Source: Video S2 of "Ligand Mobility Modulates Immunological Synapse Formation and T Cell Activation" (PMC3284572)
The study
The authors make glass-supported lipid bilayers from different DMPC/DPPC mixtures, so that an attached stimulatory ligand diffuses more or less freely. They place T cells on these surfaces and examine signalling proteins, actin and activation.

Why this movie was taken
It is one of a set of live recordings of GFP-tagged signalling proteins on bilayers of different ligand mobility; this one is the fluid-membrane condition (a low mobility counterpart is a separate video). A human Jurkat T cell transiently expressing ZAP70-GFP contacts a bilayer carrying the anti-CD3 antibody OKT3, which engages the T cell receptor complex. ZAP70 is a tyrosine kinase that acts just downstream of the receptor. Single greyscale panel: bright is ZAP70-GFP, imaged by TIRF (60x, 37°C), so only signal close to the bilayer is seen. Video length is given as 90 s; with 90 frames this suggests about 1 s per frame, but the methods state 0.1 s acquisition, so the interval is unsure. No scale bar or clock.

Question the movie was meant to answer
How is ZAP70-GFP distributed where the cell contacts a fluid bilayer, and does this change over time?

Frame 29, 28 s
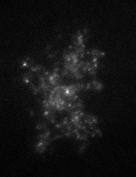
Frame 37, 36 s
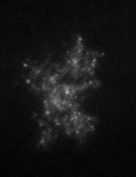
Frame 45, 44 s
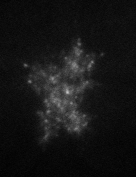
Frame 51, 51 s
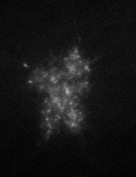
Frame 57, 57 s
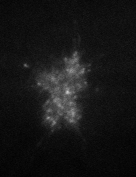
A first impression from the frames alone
ZAP70-GFP is nearly conserved while the contact halves, as if a bound pool is compressed. Seen, using the measurements in the notes: total signal falls only about a tenth after its peak while area falls to about half, and the middle nearly doubles in brightness. If membrane simply peeled off the bilayer, its ZAP70 would leave the TIRF field and total signal should fall roughly with area. Inference: the retreating edge sweeps most of its ZAP70 inward, which mobile OKT3 would allow, so area loss and signal loss are uncoupled. New recruitment or closer membrane apposition in the middle could instead offset a real loss at the edge, and bleaching acts against all of these.

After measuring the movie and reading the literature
Shrinking T cell contact draws ZAP70 inward, incompletely
In one T cell on a fluid artificial membrane, 21 of 24 tracked ZAP70 spots near the edge moved inward as the contact shrank to under half, but about a third of the light was lost, so the claim that ZAP70 is nearly conserved does not hold as measured.

First, what could not be tested: there is no ligand channel, membrane dye, photoactivation or bleaching control, so the proposed compression of a receptor-bound pool is an inference. What can be tested in this one Jurkat cell splits the first reader's claim: ZAP70 does move inward, but its signal is not nearly conserved as measured.

From frame 29 to 90 the contact falls to 0.43 of its area. Meanwhile the background rises 2.2-fold, with noise that behaves like added light rather than gain. This haze decides the total. Corner or low-percentile backgrounds give near-conservation (0.97-0.98 of peak); fitted, border and local-ring backgrounds give 0.57-0.69. The claimed loss of a tenth probably reflects incomplete subtraction (inference). The middle brightens about 1.4-fold and then levels off; it does not double at a fixed region.

A movie in which membrane merely peels away is also a poor fit. Of 24 edge puncta followed from frame 41, 21 move inward by at least 3 pixels. The same tracker finds 16 of 16 in a synthetic conserved contraction and 4 of 18 in a synthetic peel. Signal inside the final footprint rises 1.19-fold, between peeling (no rise) and conservation (1.55), then falls back to 1.04.

One of my own tests failed. Optical flow predicted more signal than was seen (ratio 0.62), but the synthetic peel gives 0.64, so this cannot separate sweeping with loss from peeling; it argues only against conservation (1.10, or 0.94 with mild bleaching). Few edge tracks were followed all the way to the final footprint (3 of 9 and 1 of 6).

Bleaching is the main gap. The low-mobility Jurkat cell loses 0.31% per frame on average without contracting, and faster early on. Conservation would need about 0.8-1% per frame here, which is unlikely but not excluded.

Both fluid ZAP70 cells (2 of 2) show area loss exceeding signal loss. Of two low-mobility ZAP70 cells, one lacks it and one shows it weakly. SLP76 clusters in one non-shrinking cell also move inward, so cluster transport does not depend on contact shrinkage.

The source paper already reports long inward ZAP70 tracks and stronger actin contraction on fluid membranes. Contracting B cells are known to pack receptors more densely while relative Syk falls. What is left is a modest, single-cell accounting of a known kind of event. Labelled OKT3, a membrane dye and a bleaching control would settle it.

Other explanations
1. STRICT CONSERVATION hidden by bleaching, about 15%. For: 21 of 24 puncta move in; bleaching in this cell is unknown. Against: needs about 0.8-1.0%/frame, 2.5-3 times the average S1 decline (0.31%/frame) though not far above S1's early rate (about 0.7%/frame, one window); total corrected at 0.31% is 0.69-0.76 and at 0.5% 0.75-0.84.
2. PEELING with static interior, about 3% alone. For: same flow balance as real data (0.64 vs 0.62); f41 signal already inside the final footprint is 0.57, observed 0.59. Against: 21 of 24 puncta move in and the footprint rises. It may contribute to the loss.
3. RECRUITMENT OR CLOSER APPOSITION as the main cause of central brightening, about 10%. For: net gain above flow before f29 (1.35); dark gaps fill (core p10 8.9 -> 53.7). Against: no net gain above flow after f41. Apposition not testable.
4. HAZE as main cause, about 2%. For: field-wide rise starting at f1, brighter near the cell (local ring 14.6 -> 25.2). Against: footprint gain survives ring subtraction (109.9k -> 127.6k at f57, then 108.5k).
5. Display gain or spliced frames: not supported.

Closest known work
Nearest: PMC10715734 (passages opened): contraction of B cells on planar bilayers raises density of gathered ligand/BCR, while Syk relative to receptor falls with density. Same: contraction concentrates receptor assemblies, kinase does not keep pace. Differs: B cells, labelled ligand, Syk in fixed cells. Left as new: only a whole-contact ZAP70 light balance in T cells, without a ligand channel.
PMC3284572 (source, opened): inward ZAP70 transport and actin contraction on fluid bilayers; no balance.
PMC3275606 (passages opened): myosin IIA moves TCR clusters inward almost ten times faster than the edge contracts; pZAP-70 colocalization with TCR decreases with time.
PMC5560663 (passages opened): actomyosin arcs transport TCR clusters.
PMC6336795 (passages opened): component dissociation from microclusters; the passages found do not treat contraction.
Other hits seen only as title and opening.

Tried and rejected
Flow mass balance as proof of a leaky sweep: withdrawn, because a synthetic peel gives the same value (0.64 vs 0.62); kept only against conservation. Corner and low-percentile backgrounds: recreate near-conservation by under-subtracting the haze. Raw-threshold area: haze crosses it. Punctum brightness as a bleach gauge: the left tip spot rises then falls (936, 1719, 587) and the central spot merges with its surround. Display gain: rejected by noise scaling. S1 as a clean bleach control: only a rough guide, different cell and unknown exposure.

